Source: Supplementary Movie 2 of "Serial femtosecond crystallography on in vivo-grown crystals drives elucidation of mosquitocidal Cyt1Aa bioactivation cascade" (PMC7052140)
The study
The authors study Cyt1Aa, a protein toxin that the bacterium Bacillus thuringiensis israelensis makes as tiny crystals and that is used against mosquito larvae. They determine the protoxin structure and test, with mutants, cultured cells and artificial membranes, how the toxin acts.

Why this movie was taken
It is part of the cell tests of the toxin. A cultured insect cell (Sf21 line, from Spodoptera frugiperda) is exposed at the same time to 400 nM activated Cyt1Aa and to FITC-dextran of 1.4 nm radius, a green fluorescent tracer added to the solution around the cells. Green shows where the tracer is; no other label is stated. Single panel, laser scanning confocal microscope (488 nm excitation). The printed clock runs from 00 h 00 min to 00 h 19 min; no scale bar is visible in the two frames checked. A companion movie (Supplementary Movie 1) shows an Sf21 cell with the tracer only, as control.

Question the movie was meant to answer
During exposure to the toxin, does the distribution of the green tracer or the appearance of the cell change, and if so, when and where?

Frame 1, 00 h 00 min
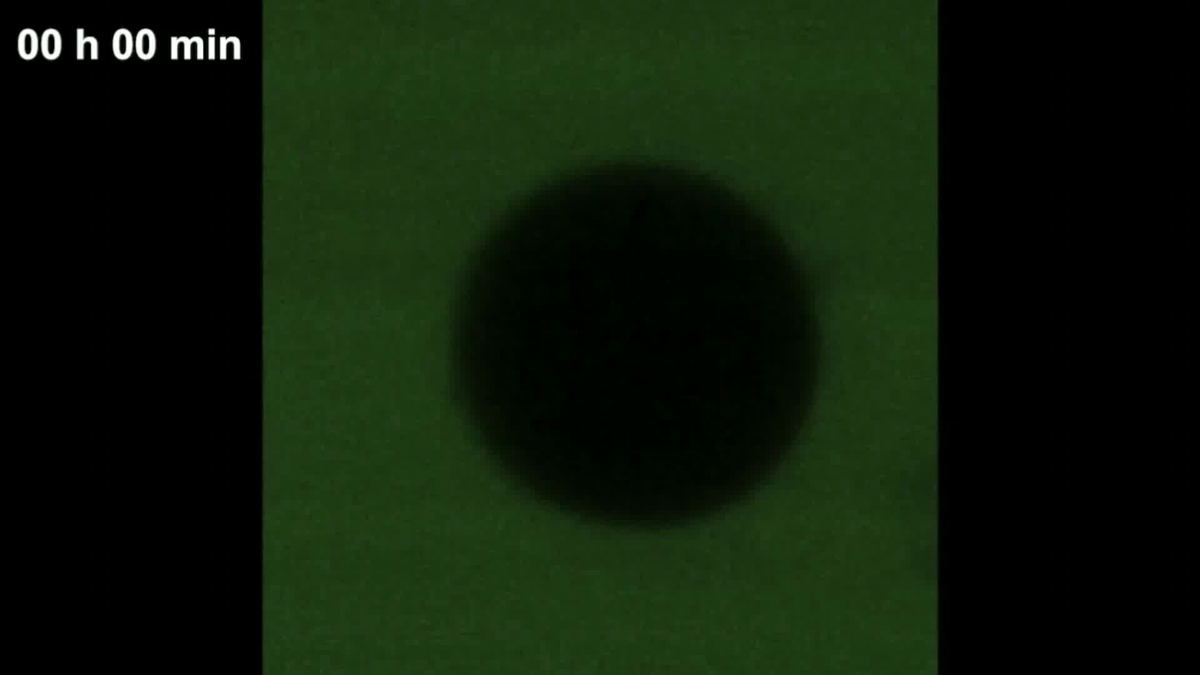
A single Sf21 cell, an insect line derived from fall armyworm ovary, sits in medium containing both activated Cyt1Aa and FITC-dextran. Its plasma membrane normally holds back a hydrophilic polymer of 1.4 nm radius, which cannot dissolve through lipid and is too large for ion channels. An intact cell could take up dextran only slowly by endocytosis, which would give small vesicles rather than an evenly filled cytoplasm. The tracer therefore tests the membrane barrier. In other work, Cyt toxins bind membrane phospholipids directly, without needing a protein receptor, then insert and assemble. Whether they open defined pores or disrupt the bilayer more like a detergent has been debated. Entry of the tracer would show openings wide enough to pass it, but would not by itself separate these models.

At time zero the barrier is holding: FITC-dextran fills the medium, while the whole cell interior is almost free of it. The cell is round and smooth in outline, with no blebs visible. Its slightly blurred border probably reflects curved membrane within the optical section, not leakage. Toxin may already be binding, but it is unlabelled. Nucleus and organelles are also unlabelled, so we cannot see their state. Smaller lesions passing only ions would also escape detection by this tracer.

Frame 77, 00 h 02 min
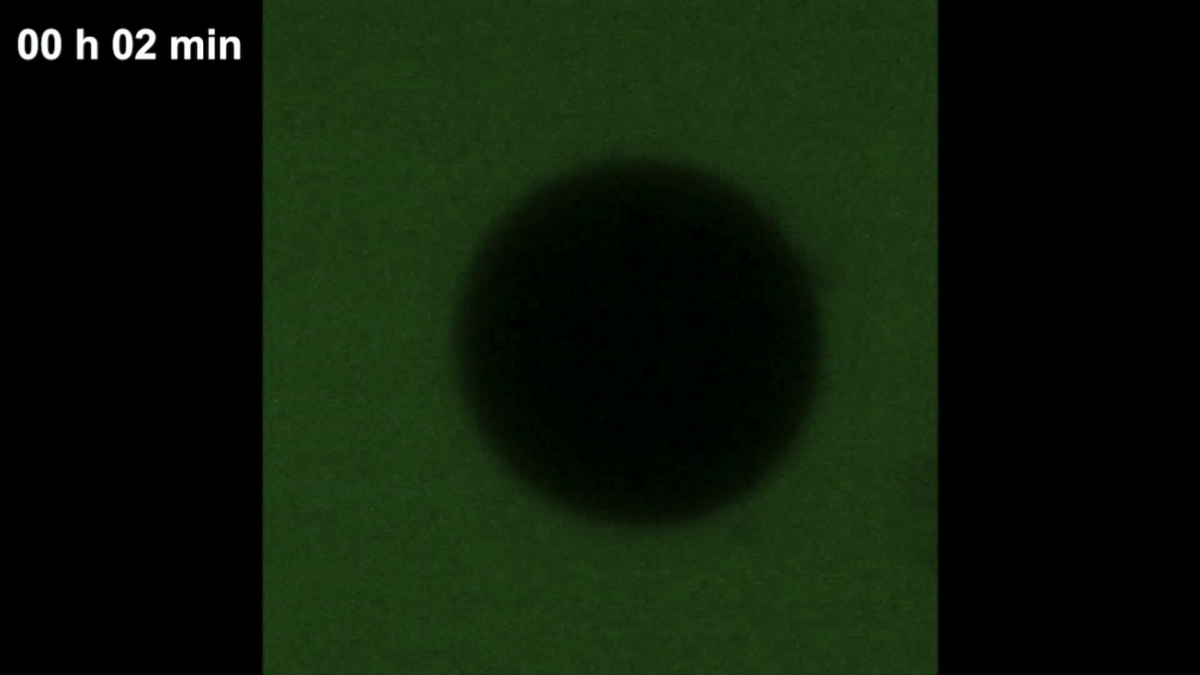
The Sf21 cell still keeps FITC-dextran out after two minutes with activated Cyt1Aa: its interior stays as free of tracer as at the start, and it remains round, with no bleb and no measurable swelling. Once openings wide enough exist, a polymer this small would cross a cell of this size by diffusion within seconds to a minute or so, so many such openings would probably already show as a rising cytoplasmic signal. The membrane therefore has few or none yet.

This lag does not mean the toxin is idle. Cyt1Aa probably has to reach the membrane, insert and build up or oligomerise before lesions become large enough, and none of these steps is visible here. Smaller, ion-passing lesions could come first; the resulting osmotic water entry would be expected to swell the cell, but the steady diameter gives no sign of that so far. Membrane repair might also be delaying failure.

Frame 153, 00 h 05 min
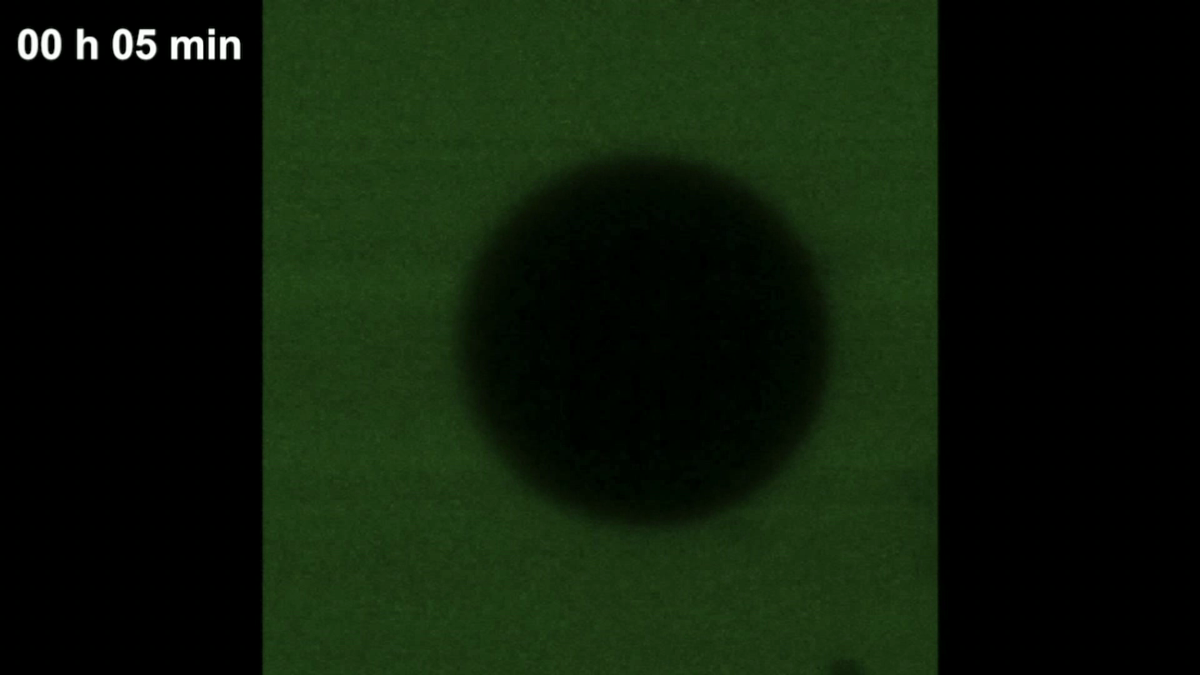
The Sf21 cell still holds its barrier against FITC-dextran after five minutes with activated Cyt1Aa: its interior remains as good as free of tracer, with no bright patch along the membrane and no filled vesicles. Openings that pass a 1.4 nm polymer are therefore still absent, or too few or short-lived to detect.

The cell may, however, be starting to swell. Its diameter looks nearly 2% larger, mostly over the last minute or so, while the outline stays round and free of blebs. If real and equal in all directions, that is roughly 5% more volume. Water entering through early ion-passing lesions could do this, but the toxin is not needed: in the companion control, two Sf21 cells given tracer alone widen by about 4-6% over the same five minutes and still exclude it. A mild osmotic mismatch with the tracer solution, or the cell resettling, is therefore at least as likely, and the enlargement cannot be read as a sign of Cyt1Aa action.

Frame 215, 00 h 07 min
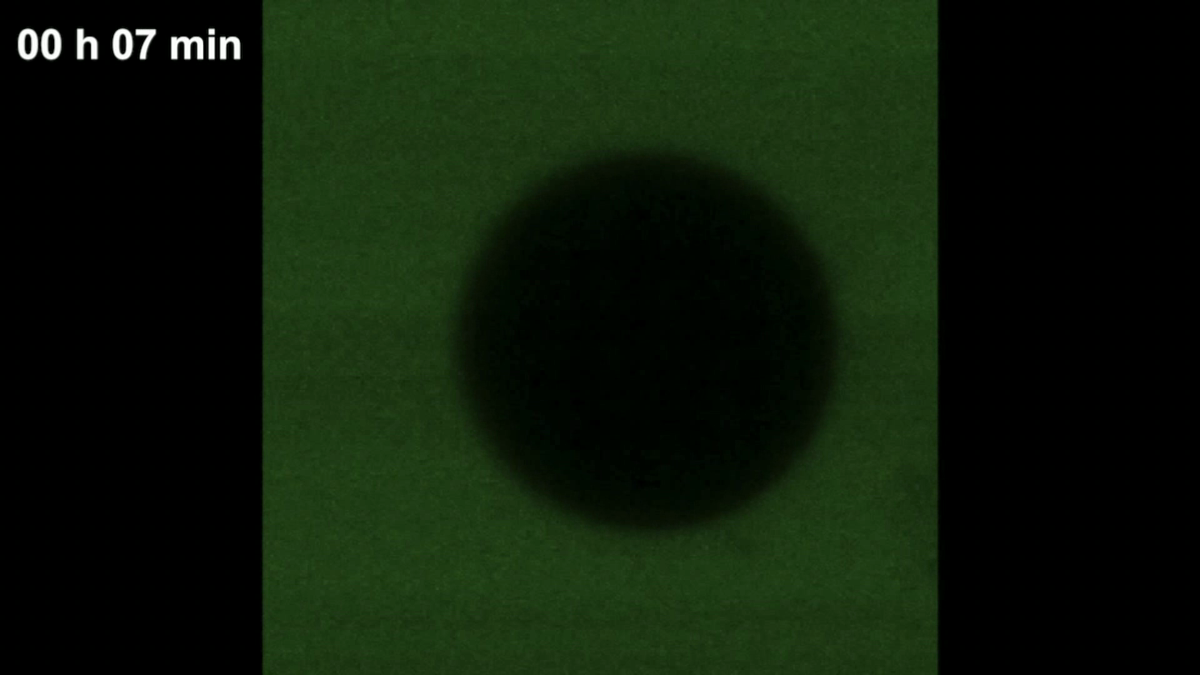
The Sf21 cell keeps enlarging while still excluding FITC-dextran, so water is probably entering faster than the cell can expel it. Its diameter grows by roughly another 2-3%, mostly before minute 6 and more slowly afterwards. That makes about 4-5% since the start, or some 12-15% more volume if the cell expands equally in all directions. It widens on all sides and stays round, without a bleb, and its border does not blur further, which makes focus drift a less likely explanation; flattening is not excluded.

This swelling need not come from Cyt1Aa. In the tracer-only control, two Sf21 cells widen even more over the same seven minutes, by about 6-9%, and keep the tracer out. Lesions that pass ions but not this 1.4 nm polymer remain possible, yet the movie gives no evidence for them: the interior shows no tracer rise, even just beneath the membrane. The apparent surface has grown by nearly a tenth, more than a flat bilayer usually stretches before rupturing, so the cell is probably unfolding reserve membrane. The control cells manage the same without losing their barrier.

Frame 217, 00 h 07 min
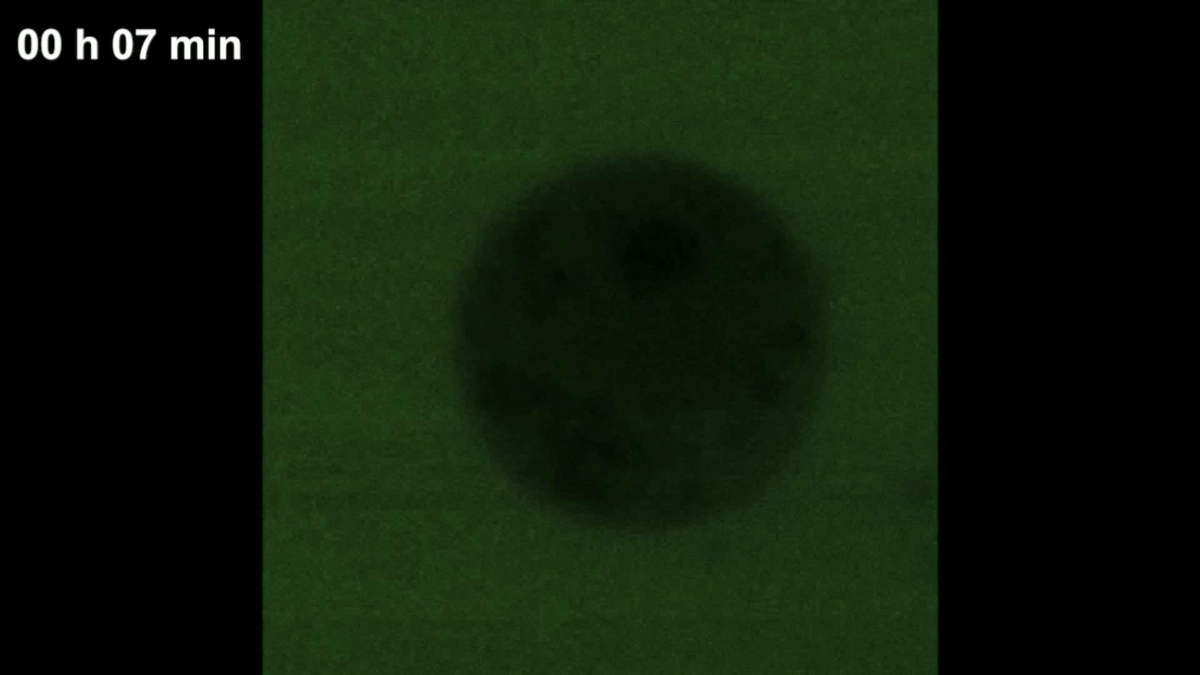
The Sf21 cell abruptly loses its barrier to FITC-dextran: from one scan to the next, about five seconds apart, tracer appears across nearly the whole interior and reaches roughly half the medium level in the cytosol, with no gradual rise beforehand. The medium does not brighten, so a detector change cannot explain it. The side away from the largest dark body is slightly fuller and the cell centre slightly less full. That could mean entry began on that side, but line-by-line scanning during such fast filling would give much the same slope, so no entry site is resolved. Patches that stay dark are probably membrane-bound organelles or lipid droplets. The nucleus should not exclude a polymer this small, because nuclear pores pass it.

This switch suggests that lesions crossed a size or number threshold, probably as Cyt1Aa built up cooperatively in the membrane. Membrane tension from swelling may have helped, but it is unlikely to be enough alone, since cells in the tracer-only control enlarge more and stay sealed. The cell now looks 1-2% narrower, mainly on one side, which would suit release of pressure, but its paler border makes that uncertain. It stays round and unblebbed, so the envelope has become leaky without visibly collapsing.

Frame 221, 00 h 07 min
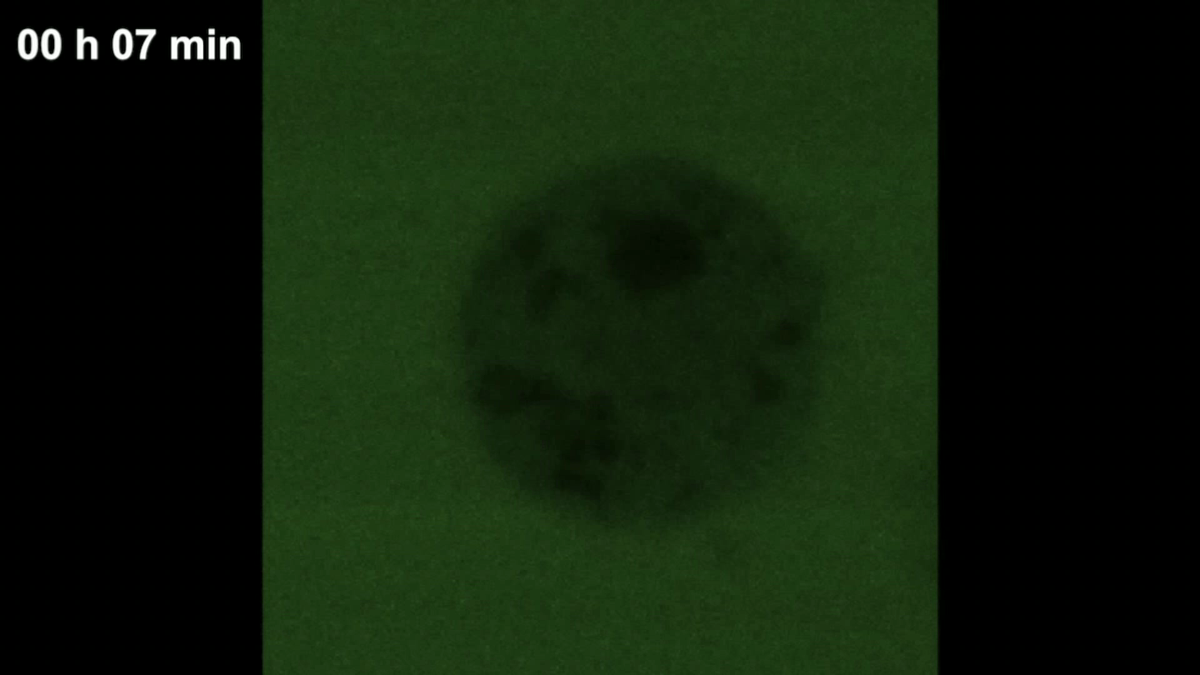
The lesions in the Sf21 plasma membrane stay open, with no sign of effective resealing: FITC-dextran keeps rising in the cytoplasm within the same clock minute, though it remains clearly below the level in the medium. The rise is nearly uniform and shows no front moving in from one side. Diffusion inside the cell is therefore probably faster than entry, and the leaky membrane sets the pace of filling. Many scattered openings would fit this best, but one or a few cannot be excluded.

As the cytosol fills, the tracer-free bodies stand out more sharply: one about a quarter of the cell's diameter, and smaller ones clustered near the periphery. They probably are vacuoles, other membrane-bound organelles or lipid droplets. Any membranes around them still hold back the tracer, so damage appears largely confined to the cell surface so far. The cell stays round and unblebbed. Its slightly narrower look may only reflect the fading contrast at its border, so neither further swelling nor shrinkage is established.

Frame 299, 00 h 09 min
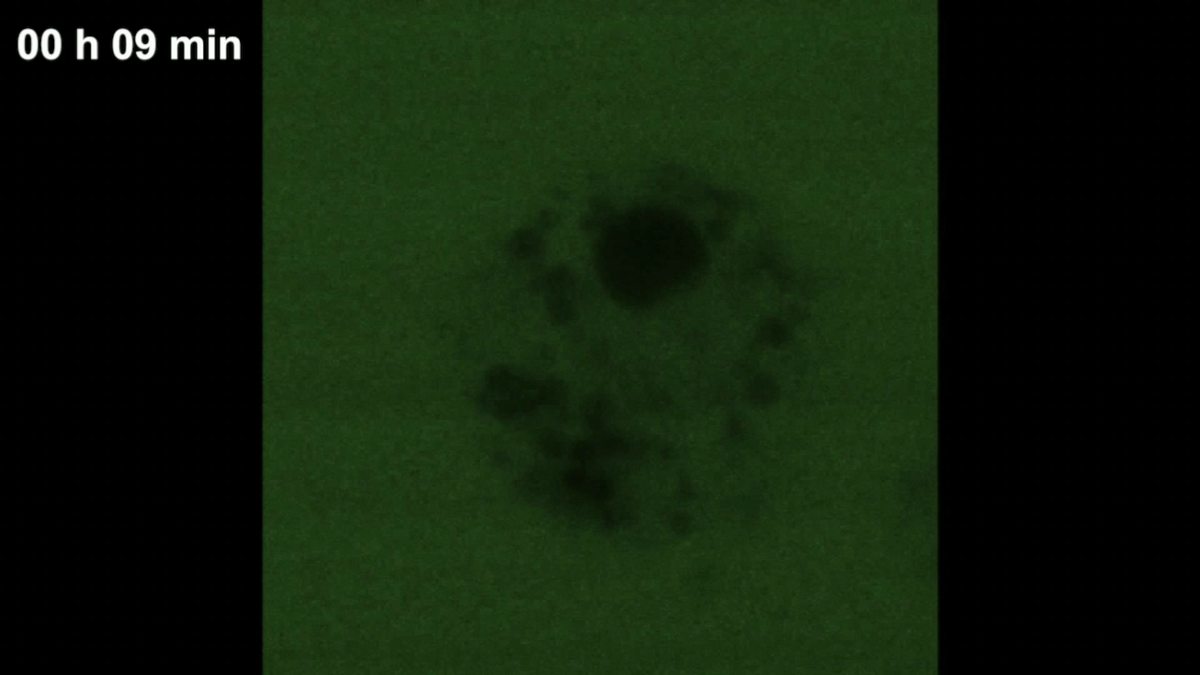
The Sf21 cytosol has nearly equilibrated with the medium. Most of the remaining FITC-dextran entry finishes before the end of minute 7, and the level then changes little. This plateau is what diffusion through persistently open lesions would give as the gradient disappears; it need not mean resealing. The slight remaining dimness probably reflects volume occupied by organelles and macromolecules. With tracer now similar on both sides, the plasma membrane can no longer be traced, so neither cell diameter nor blebbing can be judged well. The peripheral bodies largely hold their places, which argues against gross collapse or dispersal of the contents.

Internal compartments still exclude tracer two minutes after the breach. The largest rounds up from a flattened oval during minutes 8 and 9: its short axis grows by about a tenth while its long axis hardly changes, so its cross-section increases by roughly a fifth. It is probably a vacuole swelling as cytosolic solutes exchange with the medium, or relaxing as its surroundings loosen; a focus shift could contribute. Its retained barrier suggests that Cyt1Aa has not permeabilised it to dextran, unless it is a lipid droplet.

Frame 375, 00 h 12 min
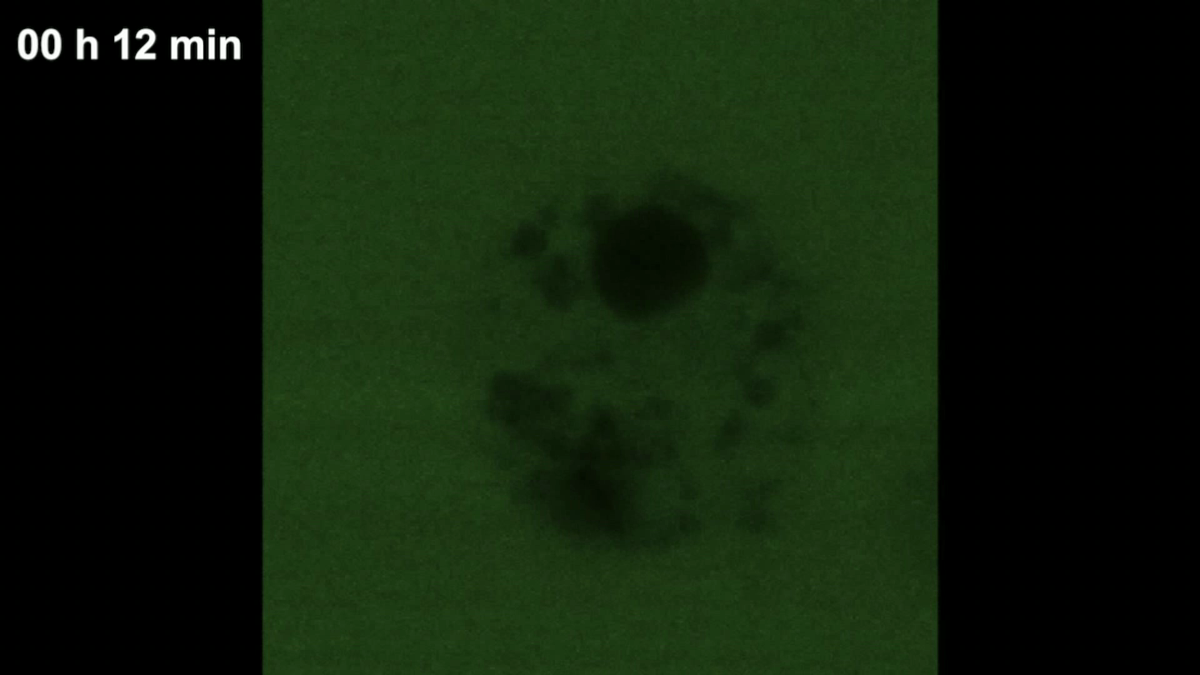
The permeabilised Sf21 cell stays at its tracer plateau: FITC-dextran in the cytosol remains close to the level in the medium, so the earlier barrier does not return. With no gradient left, this cannot show whether individual lesions are still open.

The main change is internal. The largest tracer-free body slowly widens by about a tenth and becomes rounder, without visibly absorbing a neighbour. Continued growth favours a water-filled vacuole over a lipid droplet, which should not swell osmotically. Ions exchanged through the leaky cell surface, together with probable loss of ATP and pump activity, could draw water into it. A focal plane nearer its middle could explain part of the increase. Its limiting membrane still excludes dextran about five minutes after the breach.

Several peripheral bodies drift slightly inward, and the crowded group opposite the vacuole loses its separate outlines. The cytoskeleton may be loosening or the contents contracting, but defocus could also blur that group. No dispersal is visible.

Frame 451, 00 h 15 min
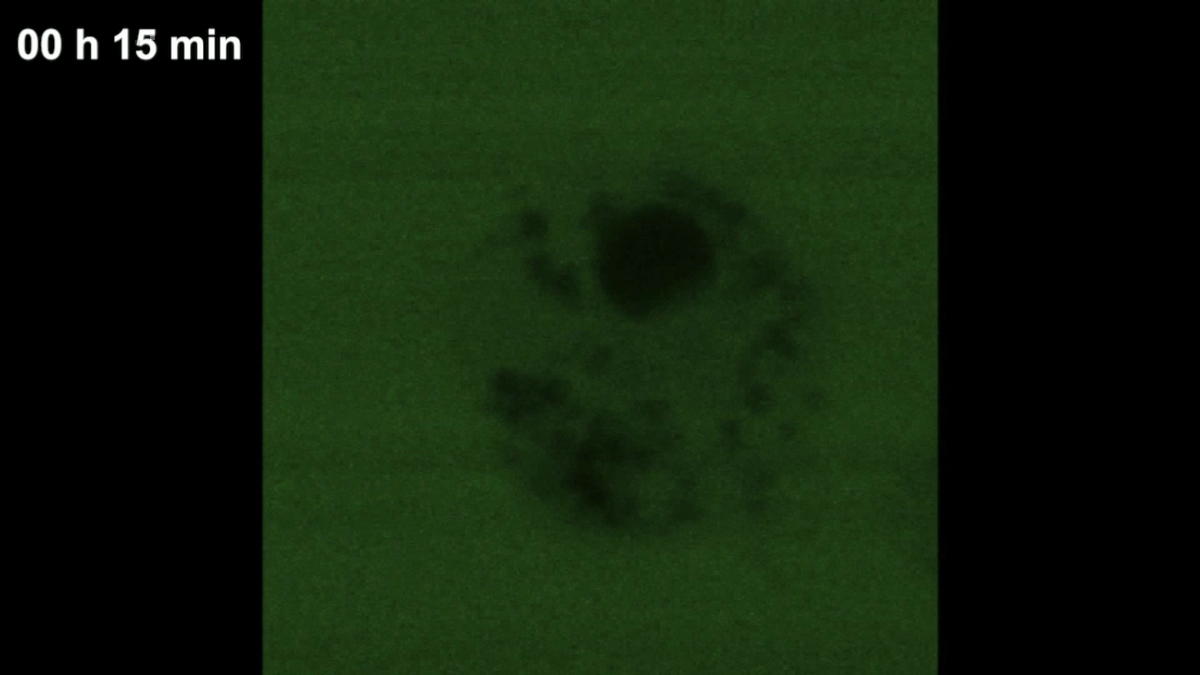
The permeabilised Sf21 cell has settled into a nearly static state: cytosolic FITC-dextran stays level with the medium, and the contents neither disperse nor collapse. The large vacuole-like body has stopped growing. Its width changes by no more than its blurred edge allows, though it becomes slightly less regular in outline, and it still excludes tracer about eight minutes after the breach. The osmotic imbalance that probably drove its swelling may be spent, or its membrane may resist further stretch.

The crowded group opposite it gradually becomes smaller and less dark, and its parts separate a little again. Tracer may be entering some of these compartments, or they may be shifting out of the optical section. The returning outlines favour a change of focal level and weaken the earlier idea of contracting contents. Peripheral bodies make only small shifts, probably passive drift in a residual cytoplasmic scaffold. Any internal damage therefore remains limited and uncertain beside the loss of the plasma-membrane barrier.

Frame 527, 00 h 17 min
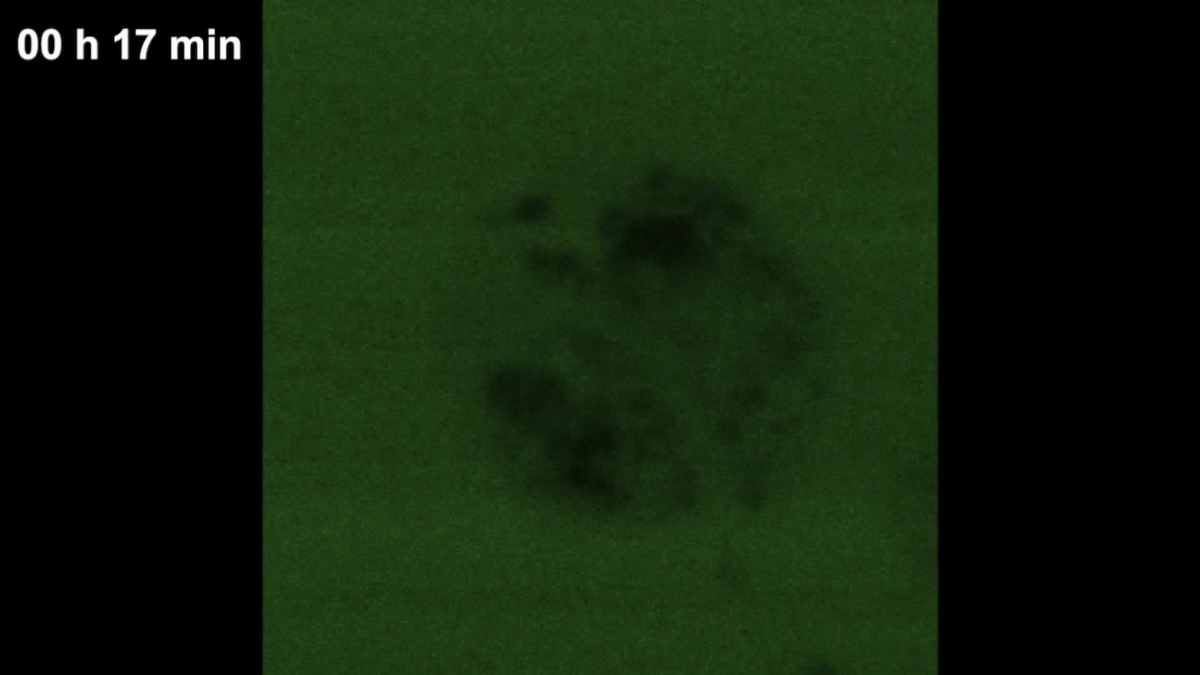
The large vacuole-like body loses more than half of its cross-section in the permeabilised Sf21 cell, so the near-static state of minute 15 did not last. The loss begins gradually within minute 15. The side facing the cell centre softens and draws back, leaving a smaller, irregular, blurred body near the cell edge. The body's core stays dark, while the ground it gives up shows an intermediate tracer level before nearing that of the cytosol. Dextran leaking into one well-mixed lumen should brighten all of it together, so the vacuole is more likely shrinking, or its sloping wall is moving out of the optical section. Gradual loss over more than a minute also argues against sudden bursting, though a slow partial collapse remains possible.

The small bodies beside it change orientation, nearly vanish and reappear, and many peripheral outlines soften. This favours vertical drift of loosely held organelles or of the whole cell, probably after the cytoskeletal scaffold has weakened. The crowded group opposite largely persists, so not all contents move alike. Cytosolic FITC-dextran stays near the medium's level: the plasma-membrane barrier has not visibly recovered.

